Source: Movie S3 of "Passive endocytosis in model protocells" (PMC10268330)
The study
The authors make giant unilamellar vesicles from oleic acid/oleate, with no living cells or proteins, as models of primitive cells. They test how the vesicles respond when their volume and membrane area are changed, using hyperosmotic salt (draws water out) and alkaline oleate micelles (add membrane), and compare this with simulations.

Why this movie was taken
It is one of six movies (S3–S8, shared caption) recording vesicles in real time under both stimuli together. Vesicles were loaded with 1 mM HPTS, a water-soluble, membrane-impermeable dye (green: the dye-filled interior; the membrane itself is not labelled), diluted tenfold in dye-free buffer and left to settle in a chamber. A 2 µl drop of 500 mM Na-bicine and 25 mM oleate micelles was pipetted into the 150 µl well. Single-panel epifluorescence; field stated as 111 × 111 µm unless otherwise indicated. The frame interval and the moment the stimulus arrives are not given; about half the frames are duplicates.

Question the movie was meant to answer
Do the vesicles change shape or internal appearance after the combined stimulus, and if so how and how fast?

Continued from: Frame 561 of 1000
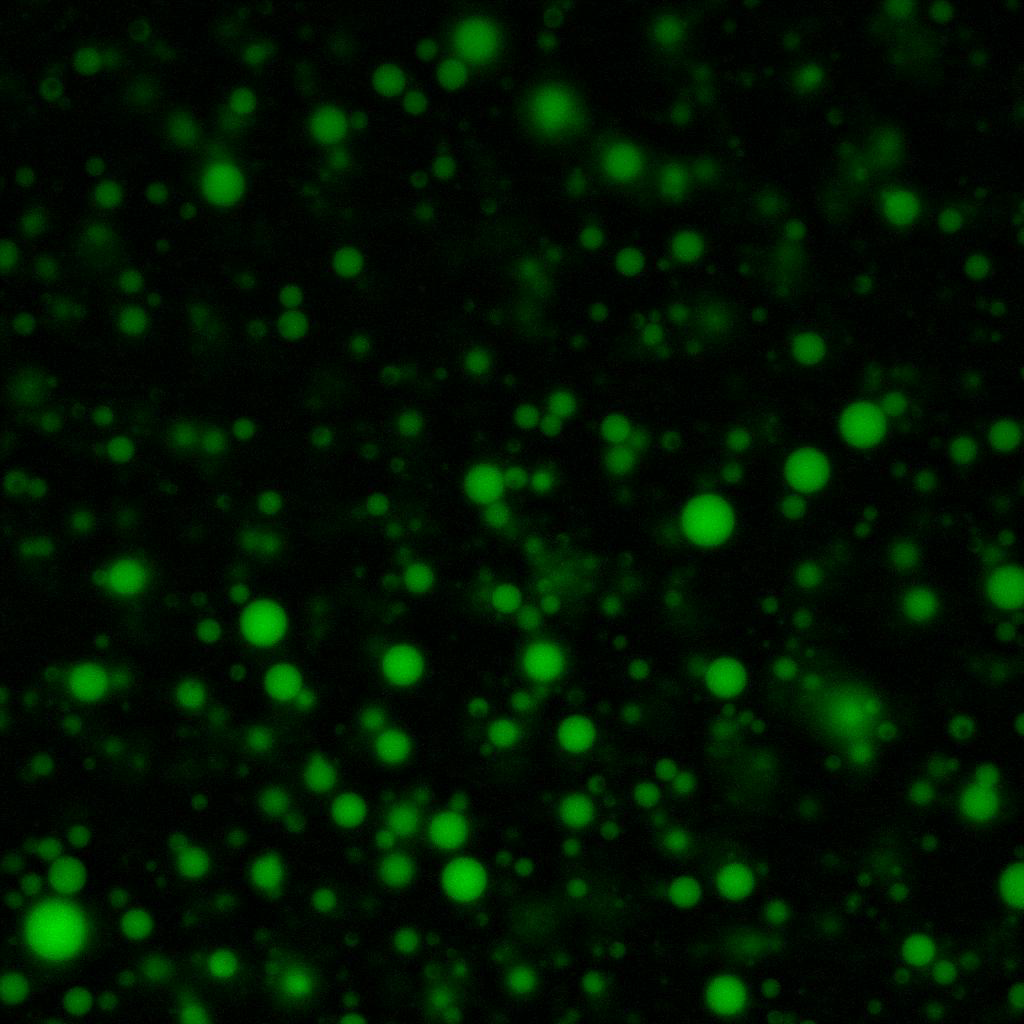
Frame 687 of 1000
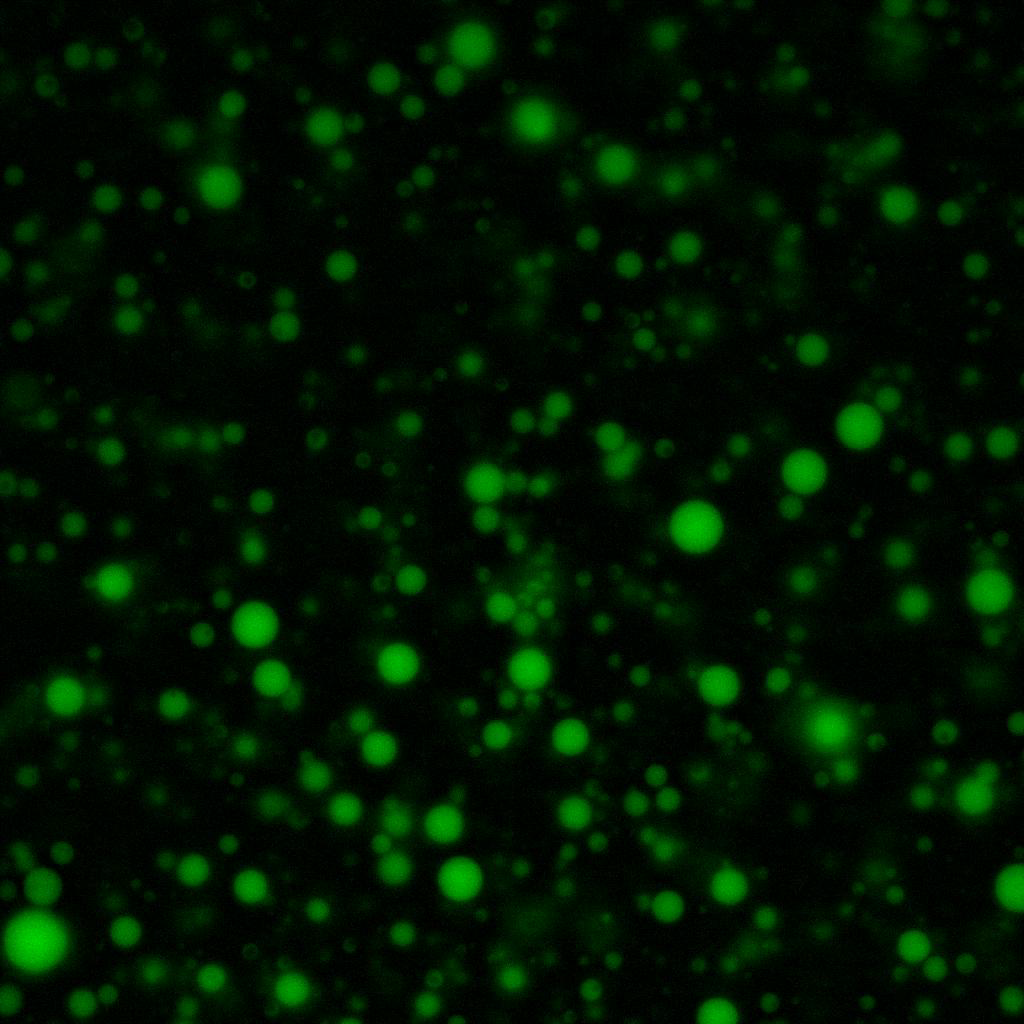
The vesicles remain in much the same state: the large ones stay round, and the apparent buds now look like chance overlap. Of the two pear-shaped bodies among the lower spheres, one gradually becomes a smooth, round, HPTS-filled sphere, while the other is rounder with its small neighbour more distinct beside it. A short rod near one edge similarly resolves into two separate round vesicles. Contact without fusion, or vesicles passing at different depths, explains these changes better than division.

Some small vesicles keep dim or patchy centres; two near the upper left hold dark interiors through the whole interval. A few more thin HPTS rims appear left of centre. These could be newly cupped membranes, but several vesicles sharpen over the same interval, including a cluster of tiny ones at the centre, so existing rings may simply be coming into focus.

The large spheres keep their diameters and dye signal despite continued unequal drift. Small vesicles around them changed shape early, so the stimulus probably reached this area, and any water loss or membrane gain in the large ones was too small to bend them visibly.

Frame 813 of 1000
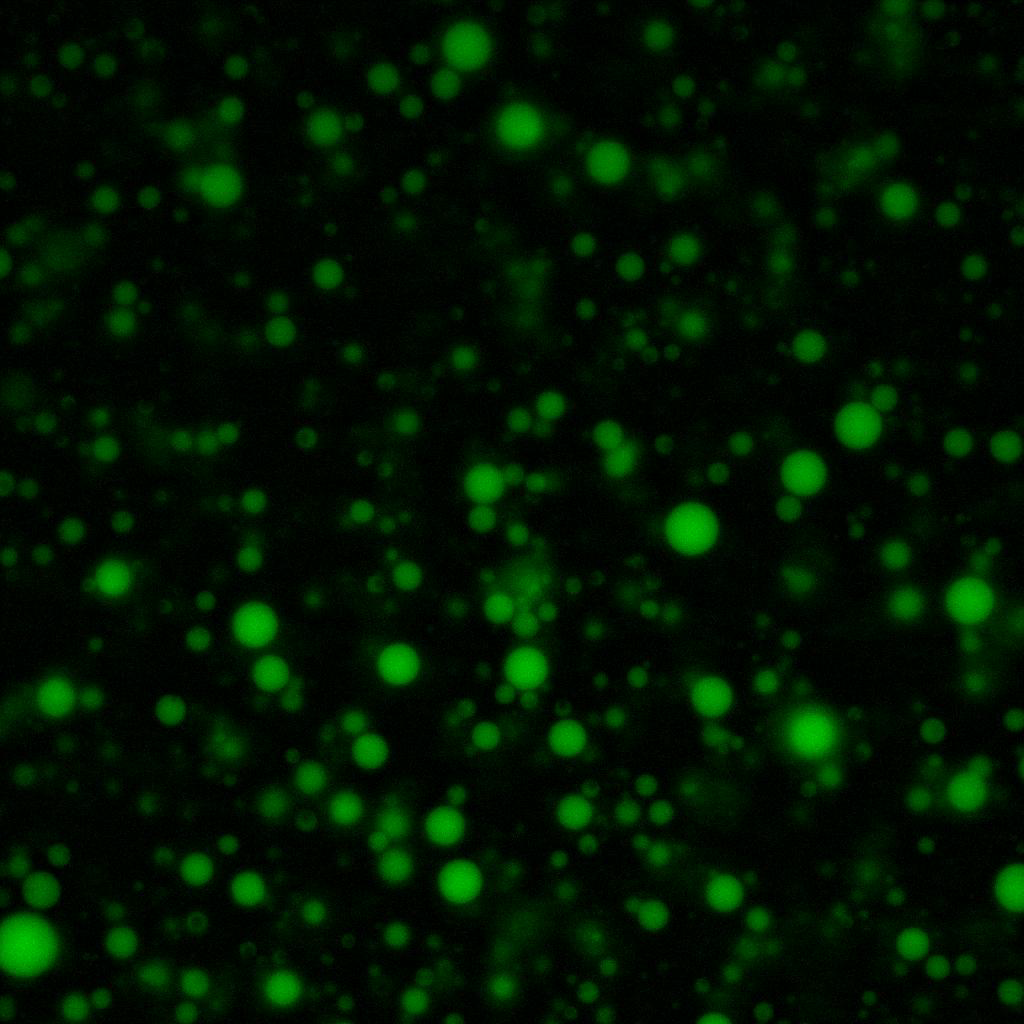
The population is now nearly static, with the early conversion of tubules and small spheres over, while dark interiors in single vesicles still come and go from view. The vesicle beside the large, out-of-focus sphere on the right starts with a dark centre, loses it by about midway and then stays an evenly HPTS-filled disc of similar width. A pocket relaxing, turning out of view or leaving focus fits; refilling by leaked dye is unlikely, since the surroundings are dark. In contrast, the isolated ring left of centre, small rings and crescents at the lower left, and two vesicles near the upper left keep their dark interiors throughout. Such long-lived pockets are probably stomatocytes or enclosed compartments rather than passing dimples.

Two large blurred spheres gain sharper, broader cores while the tiny central cluster blurs. Vertical movement or a focus shift explains both better than swelling or loss of vesicles. In-focus large spheres keep their diameters and smooth outlines as the unequal drift continues. None visibly folds inward or divides, so they have not gained enough excess area to bend visibly.

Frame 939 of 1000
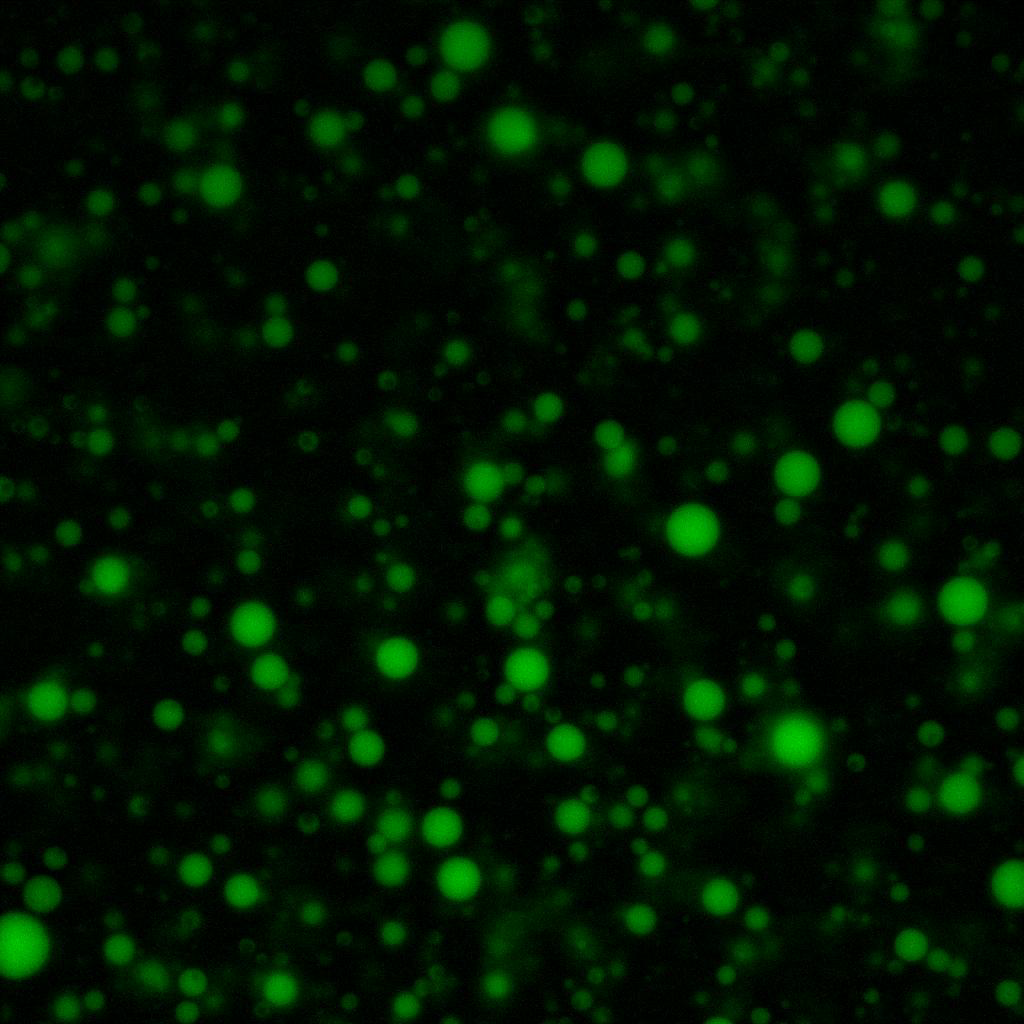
The vesicles hold their late state: large ones stay round, and a small minority of small ones keep dark interiors. The small vesicle just above a mid-sized sphere in the lower centre is a clear example. Its HPTS-filled lumen already has a dark patch at the start, which shifts around inside the round outline and is still there at the end. An open cup turning, or an enclosed dye-free compartment moving within the lumen, would both look like this, so rotation of an existing pocket explains the changes without a new fold.

At the lower left, a crescent-shaped vesicle and a smaller ring also keep their dark pockets, and the isolated ring left of centre persists. About 13 of 190 round in-focus vesicles now look dark-centred, similar to the share midway through the interval, so cupping is not spreading.

A few more patchy or ring-like vesicles appear near the left edge and lower right, but unequal drift and focus changes prevent counting them as new folds. In-focus large spheres keep their diameters and HPTS signal, with no visible division, so any excess membrane they have gained remains undetectable here.

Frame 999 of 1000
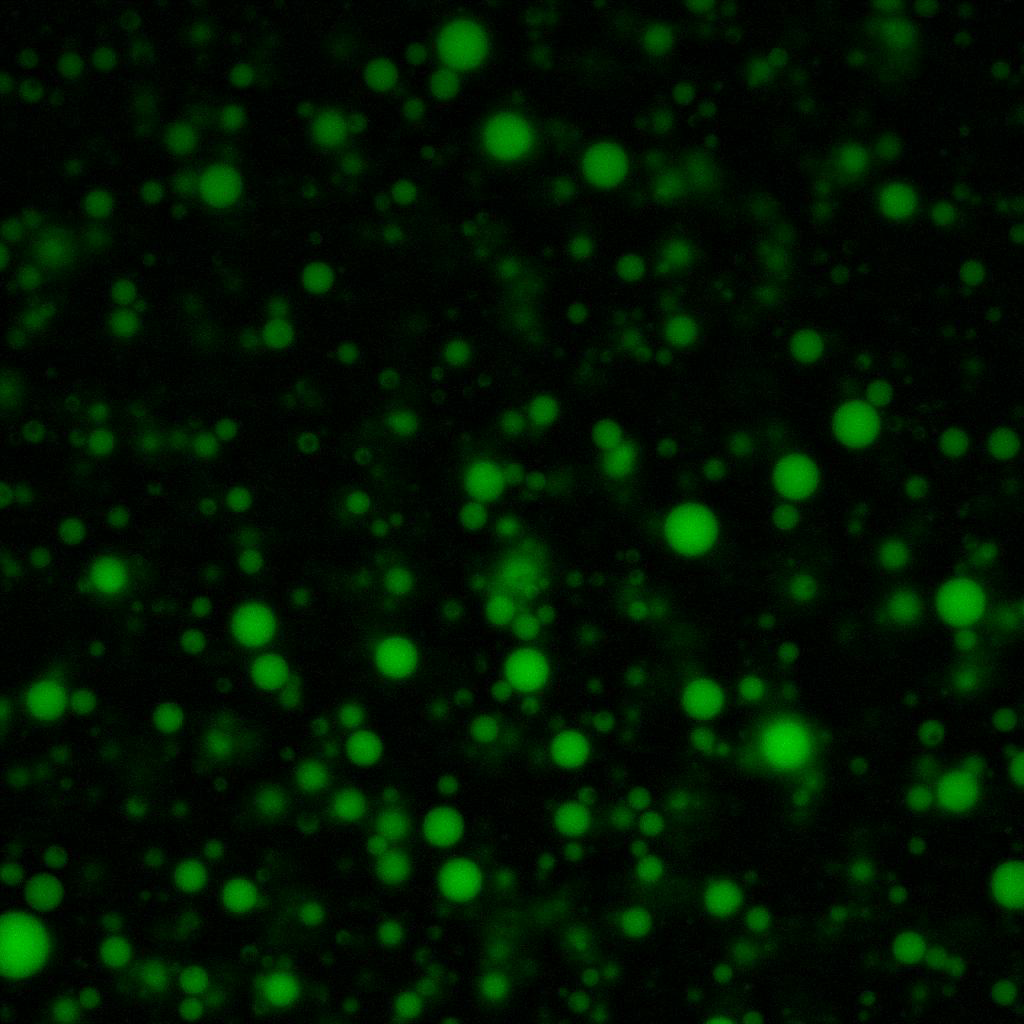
The vesicles end the movie in the state reached after the early change, with large spheres still round and HPTS-filled and a minority of small ones dark inside. The isolated ring left of centre persists, as does the patch in the small vesicle above the lower-central sphere. One lower-left cup blurs. A vesicle near the right edge, evenly filled before, again has a dark patch, which fits an existing pocket turning into view, though a new fold is possible. The brightest blurred sphere drifts sideways without visible rupture.

The combined stimulus is the likely cause of the early conversion of tubules and small spheres, but this movie has no untreated field to prove it. Fully mixed, the drop would add only about 7 mM Na-bicine and 0.3 mM oleate, so the early response probably depended on a local, transient gradient, which would also explain why shape change then stopped.

The large spheres may hide more than they show: dye above and below a small inward pocket could mask it in epifluorescence, so round outlines exclude only gross deformation.

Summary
Oleic acid/oleate bilayers enclose HPTS in water. Salt should remove water and micelles should add membrane; both leave excess area that lets a vesicle bend. The frame interval is unknown, so times are frame numbers.

At frame 1 most vesicles are filled spheres, and about one in ten in focus is elongated, including tubules 4–5 µm long. The main event comes early. Between about frames 17 and 49, three followed tubules shorten and widen into dark-centred round bodies about 2 µm across, and in-focus elongated vesicles fall from 21 to 8 by frame 81. Spheres of 2–3 µm then stretch one after another, the last followed between about frames 177 and 273, and round up again; two show dark centres by about frame 85. One loses its dark centre by frame 127, while the other keeps a spot that moves off-centre. Afterward the field is nearly static, with about 3–7% of round vesicles dark-centred, some for hundreds of frames. Spheres above about 3.5 µm keep their diameters and dye signal. Neither division nor bursting is demonstrated; apparent buds resolve as overlaps.

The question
Yes for small vesicles: tubules become round and ring-like, and small spheres pass through a stretched stage to round, sometimes dark-centred, forms. Each tubule takes roughly 30 frames, and most stretched spheres about 30–100. This resembles the prolate–oblate–stomatocyte–sphere series known for decanoate vesicles after alkali injection [PMC9224789]. A companion movie of the same experiment shows it more strongly: larger spheres also stretch and round up, and about a quarter of its round vesicles remain dark-centred. Here larger vesicles show no gross change.

The movie cannot give speed in seconds or prove cause, because stimulus arrival, frame interval and an untreated control are missing. It also cannot show whether dark pockets are sealed, or separate water loss from membrane gain.

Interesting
1. Small spheres stretch into rods before rounding, often starting from a tip. Their HPTS signal is largely kept, so they probably gain excess area without leaking. Why a sphere becomes prolate before cupping may depend on faster lipid entry into the outer leaflet, which would favour outward curvature until lipids flip. Confidence is moderate for the sequence, low for the cause. Membrane dye in 3D, with salt and micelles given separately, would test it.

2. Shape change is confined to smaller vesicles, perhaps because their greater area per volume speeds water loss and lipid uptake. But vesicles of similar size respond at different times, so local gradient or depth probably matters too. Confidence is low: dye above and below a pocket can hide it in a large sphere. Confocal sections sorted by size and distance from the drop would test this.

3. Some vesicles keep a dark spot that moves within a round outline for hundreds of frames. An enclosed vesicle-in-vesicle compartment is possible, and a turning open cup remains plausible; confidence is low to moderate. Adding a second, membrane-impermeable dye outside afterward would show which pockets are closed.

